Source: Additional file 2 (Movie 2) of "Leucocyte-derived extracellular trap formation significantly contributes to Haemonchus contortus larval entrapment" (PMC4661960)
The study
The authors co-culture third-stage larvae (L3) of H. contortus, a stomach parasite of ruminants, with bovine neutrophils (PMN) or sheep eosinophils. They ask whether the leucocytes release extracellular traps (NETs when from neutrophils: extracellular DNA with histones and granule proteins) and how these affect the larvae.

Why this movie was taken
It is a live view of a larva with bovine PMN, to accompany fixed and stained samples. One panel, greyscale transmitted light, apparently phase contrast; no fluorescent marker, so DNA is not labelled. The long body is the larva; the many small round cells are PMN. The caption refers to aggregated NETs (defined in the paper as yarn-like clumps over 50 µm, involving many PMN) and to fine NET strands. The paper does not state for this movie whether the larva is ensheathed (most co-cultures used ensheathed L3), the time since mixing, the frame interval or the scale. No clock or scale bar is visible in the frames supplied.

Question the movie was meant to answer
How does the larva move in the presence of neutrophils and NET material, and how do the larva, clumps and strands behave relative to one another?

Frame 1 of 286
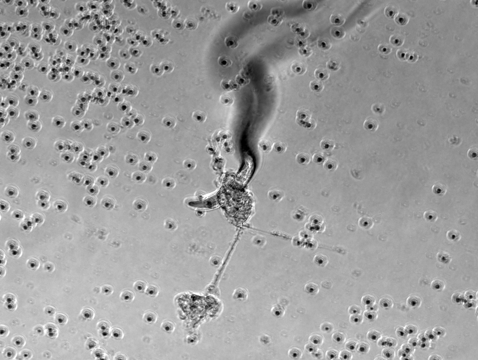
A parasitic larva and the host cells that attack it share this dish: an infective *Haemonchus contortus* L3 and bovine neutrophils. The larva swims by contracting longitudinal muscles alternately on its dorsal and ventral sides, bending against its pressurised body cavity and stiff cuticle. It is far too large for a neutrophil to engulf. From other work, neutrophils facing such targets can expel decondensed chromatin studded with histones and granule proteins, making sticky NETs that may hold a parasite without necessarily killing it. The movie tests whether this material restrains a live, muscular worm.

Trapping appears well advanced already. A dense, granular clump encloses the larva near one end, leaving a short, blunt tip (possibly the head) protruding, while the rest of the body bends up out of the focal plane. From this clump, one strand runs to a second aggregate and a finer one to a small group of neutrophils. Their straightness suggests they are under tension, so the larva may be tethered; only movement will show it. The clumps and strands fit aggregated NETs, but DNA is unlabelled, so their composition is inferred. Most neutrophils remain separate, round and refractile, so only a fraction has visibly joined the aggregates.

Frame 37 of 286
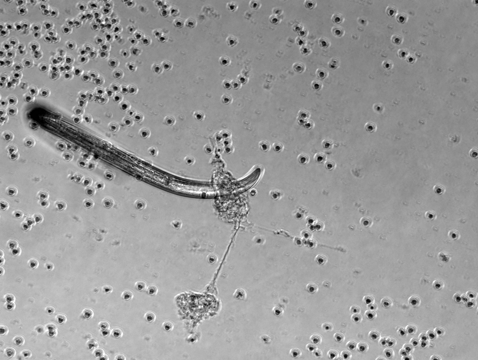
The larva is alive and strongly motile, but it is tethered: its muscles swing the body widely while the neutrophil clump holds it just behind the blunt tip. It sweeps across, curls into a tight loop, then extends in the opposite direction. The tip reverses direction too, yet never leaves the clump, so the hold works like a flexible collar that permits pivoting but prevents escape. The free end is drawn out into a fine, kinked tail, which supports the blunt tip being the head. That whip-like tail also fits a retained L3 sheath, in which case the clump would probably be gripping sheath rather than the larva's own cuticle.

The clump deforms with each swing but stays together, as expected of a cohesive, viscoelastic DNA–protein mesh. Both strands remain attached and the distant aggregate barely shifts, so adhesion to the dish probably shares the load. Most free neutrophils stay put, with no obvious new recruitment.

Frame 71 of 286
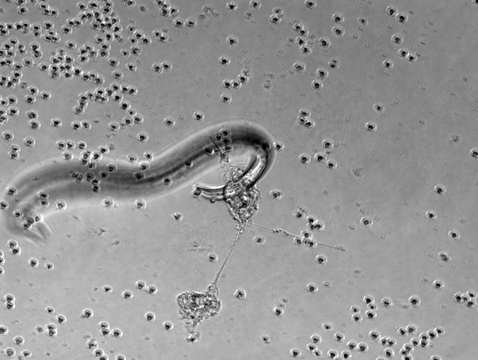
The larva keeps generating full-strength bends but still cannot convert them into travel, because the clump stays around its front end. It folds into a hairpin, with the bend rising out of the focal plane, then straightens into a shallow S-wave away from the clump. Finally it curls its front so sharply that the blunt tip points the opposite way, still threaded through the clump. Coordinated bending of the whole body argues that nerve and muscle function remain intact: the hold is mechanical, with no visible paralysis.

The clump follows the front in depth as well as sideways. During the S-wave the clump end of the main strand blurs while nearby neutrophils stay sharp, so the larva probably lifts this end off the cell layer. When the front curls over, the clump is drawn into a taper and the strand returns to focus, thin, unbroken and only slightly longer. The second aggregate hardly moves, so the pull is probably absorbed by give in the clump and strand, and by adhesion to the dish.

Some neutrophils in the body's path are displaced, probably swept by contact or flow; those farther away stay put. None visibly migrates toward the larva, so the existing material, rather than fresh recruitment, is maintaining the hold.

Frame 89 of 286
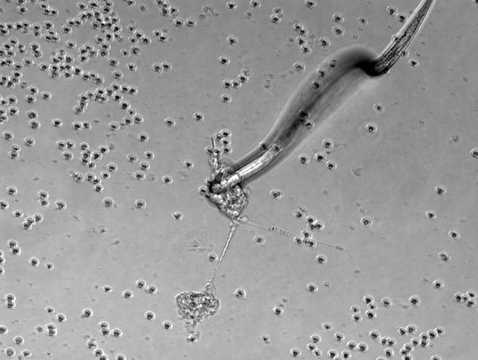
The larva reverses its swing without breaking free: after a brief pause it throws its body across to the opposite side and extends nearly straight, while the front stays threaded through the clump. Waves of muscle contraction still reach the full length, but the held front lets the body pivot rather than advance.

Once extended, the larva reworks its front end. The protruding segment shortens and the clump shifts toward the tip side, away from the extended body. This suggests the head curls back and drags the clump, though partial withdrawal into the collar could look similar.

The main strand keeps about the same length and tilts around its attachment to the second aggregate, while the finer strand is drawn slightly toward the clump. With the body out of the way, a short arm from the clump to another neutrophil group is clear. That group barely moves, so it is probably a third anchor; sharing load among several anchors could help the material survive each swing. No new recruitment is evident.

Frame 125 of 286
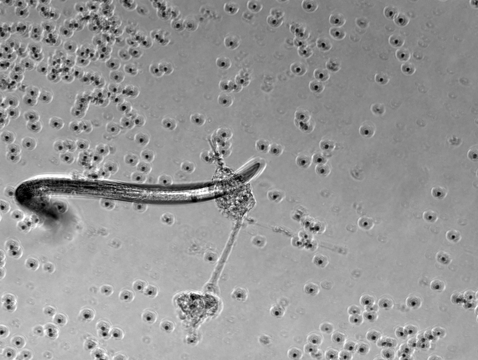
The larva makes another complete reversal and is still held. It quickly folds back over the clump into a tight loop, and its front hooks so far round that the blunt tip first reappears beneath the arching trunk, then is hidden again. It holds that posture almost unchanged, then unfolds until most of its body lies on the opposite side, with the tail end curling out of focus. The pause followed by vigorous unfolding argues against progressive paralysis.

During unfolding the blunt tip comes out beyond the clump again, pointing away from the body. Its earlier shortening was therefore reversible, through curling or limited sliding within the collar, and was not the start of an escape.

The clump is also moved in depth. As the body folds over, the main strand shortens slightly; during the pause the clump and the strand's upper end blur while nearby neutrophils stay sharp, so the larva is probably lifting its tether. The strand ends slightly longer than before the fold, still attached at both ends, as expected of an extensible tether. Its thick look at the end comes with defocus of the whole cell layer, so it is not evidence of added NET material. The second aggregate and the short arm's neutrophil group stay nearly fixed, supporting their role as anchors. Free neutrophils show no clear convergence on the larva.

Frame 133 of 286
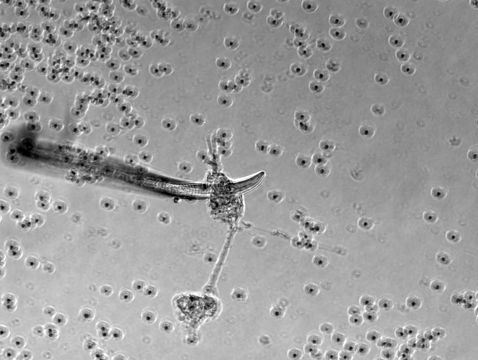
The larva passes a bend backward and reverses its curvature, but still cannot pull free. The hooked rear unrolls as the bend travels toward the tail, the trunk briefly straightens, and then the rear swings to the opposite side and lifts out of focus. This is the order expected of a contraction wave running from head to tail. Neutrophils show through the raised trunk and most keep their places, though a few in the group it crossed end slightly closer together. The larva therefore probably rides mainly above the settled cell layer, with occasional contact.

The clump is drawn toward the trunk and narrows, while the blunt tip swings about half a body width, curves more and protrudes slightly further. The collar therefore may allow a little sliding or rolling, as suspected earlier. The main strand tilts and shortens modestly but stays straight, consistent with elastic recoil as load eases, though tilt in depth could contribute. The short arm swings upright and separates into several fibres, suggesting it is a bundle. All anchors hold, and no neutrophils visibly converge.

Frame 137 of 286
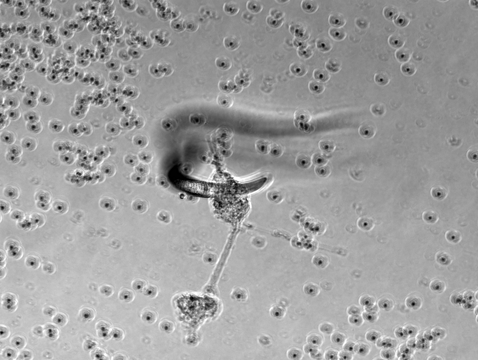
The larva now swings back over its held front by moving a bend forward, opposite to the last wave. The fold starts far down the trunk and travels toward the clump, slowing as it nears, while the rear doubles back overhead and out of focus. In free-moving nematodes, tail-to-head waves drive backward crawling, so this could be an attempt to back out, but a flexible rear being whipped around a held front could look similar.

The clump, blunt tip and a particle stuck to the trunk all shift slightly together toward the tip side. The collar therefore shows no clear slip here, unlike the sliding suspected earlier. The main strand tilts and lengthens only marginally, and the anchors hold.

Neutrophils under the trunk are left almost exactly in place as it lifts away, supporting the idea that it arches above them. The visible restraint thus remains at the clump, with no sign of new attachment along the trunk.

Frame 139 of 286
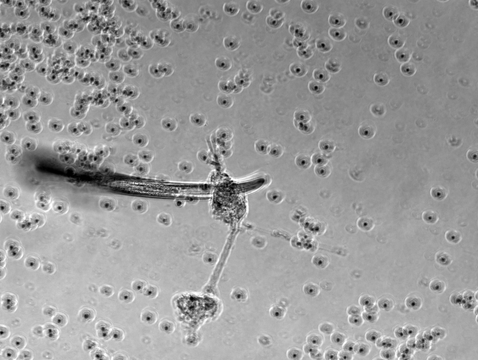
The larva unrolls its overhead fold and stretches its trunk away from the clump. The bend that had approached the collar now runs back toward the tail in a fast, continuous movement, and the rear ends up rising steeply out of focus. Muscles probably release the bend from front to back, helped by elastic recoil of the pressurised body and cuticle. Such a quick reversal weakens the earlier idea of a sustained attempt to back out, and fits alternating bends pivoting around a held front better.

The front remains trapped: the blunt tip scarcely moves, and the particle on the trunk shifts only slightly as the trunk pivots. The clump narrows a little and leans toward the trunk, but the main strand keeps its length and the anchors hold, so little of this swing is transmitted into the tether. Fine lengthwise lines along the straightened trunk could be cuticle or sheath folds, which would fit an ensheathed larva without proving it. Visible neutrophils beside the trunk stay put.

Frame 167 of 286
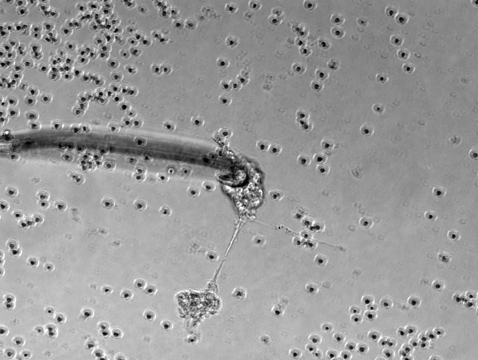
The larva stops sweeping from side to side and instead works its trapped front, curling it twice and straightening it between. In the first curl the blunt tip withdraws into the clump's outline; it then re-emerges pointing away from the trunk, and finally hooks back sharply beneath it. This repeated curling and re-emergence supports bending rather than escape. Meanwhile the trunk stays on one side but rises and falls through focus. Nematode trunk muscles bend the body mainly dorsoventrally, so the larva has probably rolled, turning that bending plane toward the vertical.

The clump follows the front: it shifts toward the tip side with each curl, returns when the front straightens, and now wraps the outside of the hook. Such recoverable deformation fits an elastic, adherent mesh. The main strand stretches only modestly, and its thinner look is partly sharper focus. All attachments persist.

The trunk now also disturbs the cell layer. As it presses across one neutrophil group, it pushes several cells together and one rounded, bright cell appears at its edge and drifts away as if detached. Most other neutrophils stay put. This local crowding is therefore mechanical, not migration toward the larva. The larva's vigour remains undiminished, so restraint still looks mechanical.

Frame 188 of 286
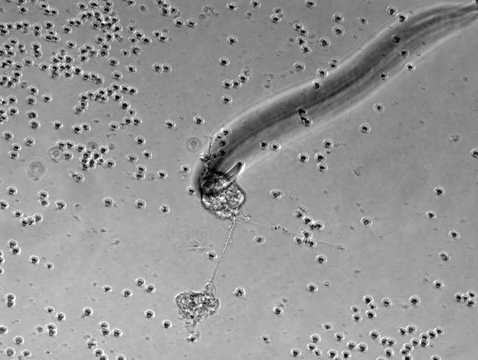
The larva completes another head-held stroke and ends in nearly the mirror image of its previous hook. It first unhooks, pushing the blunt tip out beyond the clump while a broad bend forms in the trunk. That bend lingers, creeping tailward, then opens quickly and throws the body to the opposite side. Finally the front curls back until the tip lies beside the trunk, which lifts out of focus. Opposing muscle bands therefore probably still alternate effectively, with no sign of weakening. The renewed broad sideways sweep argues against a lasting change of bending plane after the roll suggested earlier.

The clump elongates while the front is extended, then rounds up and shifts toward the outside of the new hook, again behaving like a deformable collar. The main strand tilts with little length change, and the short arm is drawn thinner while its far end stays almost fixed. The second aggregate also holds. Neutrophils along the trunk's path mostly keep their places, with no visible recruitment.

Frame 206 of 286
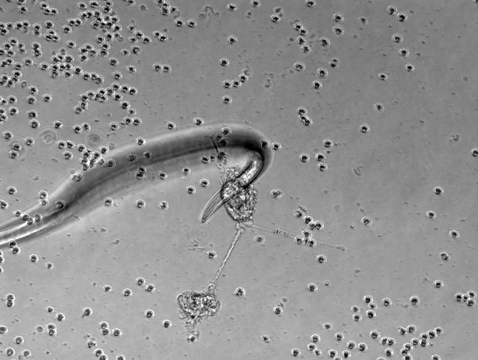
The larva completes another reversal while held: it pushes its front out of the hook, pauses with the trunk doubled back overhead, then rapidly unrolls to the opposite side. The fold moves tailward until the trunk lies nearly straight, again as expected of a head-to-tail contraction wave, probably aided by elastic recoil. The front then curls tightly, hiding the blunt tip within the clump, before the tip emerges pointing back beneath the trunk. That re-emergence again argues for bending inside the collar rather than withdrawal, and the quick resumption after the pause argues against fatigue.

The clump shifts with the curling front and draws out a granular neck toward the short arm, which tilts while its far end stays fixed. The main strand shares this load: as the front curls it lengthens by a few percent, and its clump end broadens out of focus while its anchored end and nearby neutrophils stay sharp, so the curl probably lifts the clump. The strand then recoils to slightly less than its earlier length as the tip emerges, which fits an elastic tether. The second aggregate holds, and neutrophils beneath the sweeping trunk keep their places, with no visible recruitment.

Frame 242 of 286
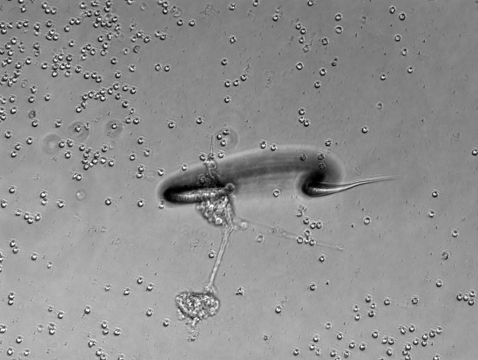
The larva again straightens away from its hold, then reverses its front, still without escaping. It throws the trunk across quickly, extends almost straight, and forms an S-shaped wave while the blunt tip bends around the clump. In a final rapid change the front folds back, so the tip points the opposite way and the trunk arches above it. Such vigour late in the movie shows no motor decline. Dark units lined up inside the trunk are probably intestinal cells; in non-feeding L3, their stored lipid is a known fuel for movement.

The clump is pulled sideways as the front folds. The blunt tip first stands well clear of the clump, then blurs and foreshortens in the last moments until little protrudes. The tip has therefore probably tilted out of the focal plane, and nothing here requires the collar to have slipped. The main strand swings about ten degrees more upright and shortens slightly, while both finer connections persist. The second aggregate stays anchored, and neutrophils beneath the trunk barely move, with no visible recruitment.

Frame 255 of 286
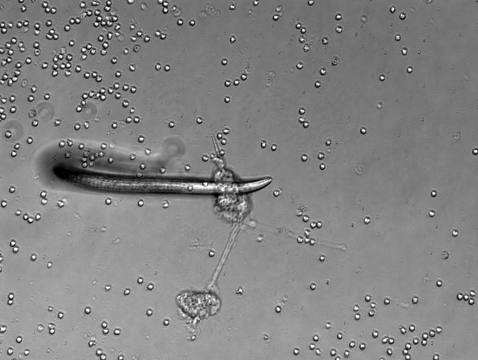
The larva re-extends its trapped front and then unrolls its overhead fold, still without escaping. The first phase is slow: the blunt tip re-emerges blurred from the clump and comes into focus pointing away from the trunk. Then the fold runs quickly toward the tail, lengthening the straight front part of the trunk, while the rear is drawn after it, still doubled back overhead. This order again fits a head-to-tail wave of muscle contraction, probably aided by elastic recoil. The tip's return through focus supports bending in depth within the collar, though some sliding remains possible.

The clump moves toward the tip side, visibly spanning the front. The main strand swings back from its upright position and lengthens by several percent, so the tether follows this stroke and is probably reloaded by it. Both finer connections and the second aggregate hold. Out-of-focus, probably suspended neutrophils drift in the sweep's direction, whereas settled ones barely move. The larva therefore likely stirs fluid above the cell layer, and nothing suggests directed neutrophil recruitment.

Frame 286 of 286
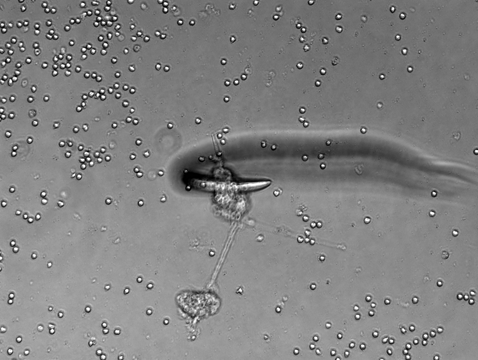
The larva ends the movie as it began: vigorous but held. It unrolls the overhead fold until the trunk is nearly straight, lingers on that side while the trunk rises and falls through focus, then quickly throws its body back over the trapped front. Even this late reversal shows no motor decline, so the neutrophil material is restraining the larva without visibly disabling it.

The blunt tip flexes, straightens and briefly blurs, then finishes almost where it started, again favouring bending within the collar over lasting slip. The clump leans toward the trunk during the sweep and largely recovers its shape, as expected of an elastic mesh. The main strand scarcely changes length, and all connections persist. A few neutrophils near the trunk shift slightly, probably from contact or flow, but none visibly gathers on the larva. Killing, longer-term escape and the DNA content of the strands remain untested here.

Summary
A muscular larva pulls against an adhesive mesh, probably neutrophil chromatin and granule proteins, that holds it without visibly disabling it. Only frame numbers give timing, as the frame interval is unknown. At frame 1 the clump already surrounds the larva near one end, probably the head, and strands link it to a second aggregate and to neutrophil groups. By frame 37 the body sweeps, coils and reverses around this hold. Repeated reversals follow, with clear head-to-tail bending waves around frames 125–139 and front-end curling around frames 139–167. The blunt tip disappears and re-emerges (frames 89–125, 167, 206, 242–255), so bending within the collar explains this better than escape. The clump stretches, shifts and largely recovers, as an elastic mesh would, and at times it seems to be lifted with the front (around frames 57–69, 98–112 and 202–204). The main strand tilts by about ten degrees but changes projected length by only about a tenth, while the second aggregate stays anchored. The trunk crowds one neutrophil group together around frames 140–152, and one cell there appears to come loose. The larva still makes a rapid reversal between frames 255 and 286, so it shows no motor decline. Most neutrophils stay separate, with no visible recruitment.

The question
The movie answers the question partly. It clearly shows vigorous bending without escape: the free body lies on opposite sides of the clump in frames 89, 139, 206 and 286, while the front stays held. The clump moves and deforms with the front, and the strands tilt but stay connected to it. The second aggregate barely moves, so the larva, clump and strands behave as a tethered system anchored to the dish. The movie does not show how the trap formed, because it is present at frame 1. Nor does it establish DNA content, larval killing, eventual escape, or normal motility without neutrophils. Slow disabling also remains possible: neutrophils reduced the motility of *Strongyloides ratti* L3 only after two to three days of co-culture (PMC8406770). It shows one larva, without a control.

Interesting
1. The clump holds one end while the trunk gathers no visible clump. In the paper's companion movie a larva also has a clump just behind its blunt end, opposite a fine tail, so the site may not be chance. Local surface chemistry or secretions at the front could explain it. The localisation is clear; its cause is uncertain, and the blunt end is the head only by shape. Scoring attachment sites on many ensheathed and exsheathed larvae, with a sheath label, would test this.

2. The tether survives repeated strokes with modest length change, because the clump deforms, the strands tilt and the clump end seems to lift. Load sharing among anchors could protect the trap. I am moderately confident of this, though depth changes could distort length. Another nematode, *Nippostrongylus brasiliensis*, is reported to destroy neutrophil traps with a secreted DNase II (cited in PMC8406770); no such breakdown is visible here. Calibrated three-dimensional imaging, cutting single strands, and DNase with a live DNA dye would test the mechanics and the role of DNA.

3. Most neutrophils neither converge nor join the mesh despite continued thrashing, and the crowding that does occur follows the trunk's contact. Recruitment may have ended, these cells may be unresponsive, or the movie may be too short. The lack of visible convergence is fairly certain; the reason is not. Time-lapse from mixing, with cell tracking, activation and DNA-release markers, and a chemoattractant control, would separate these.

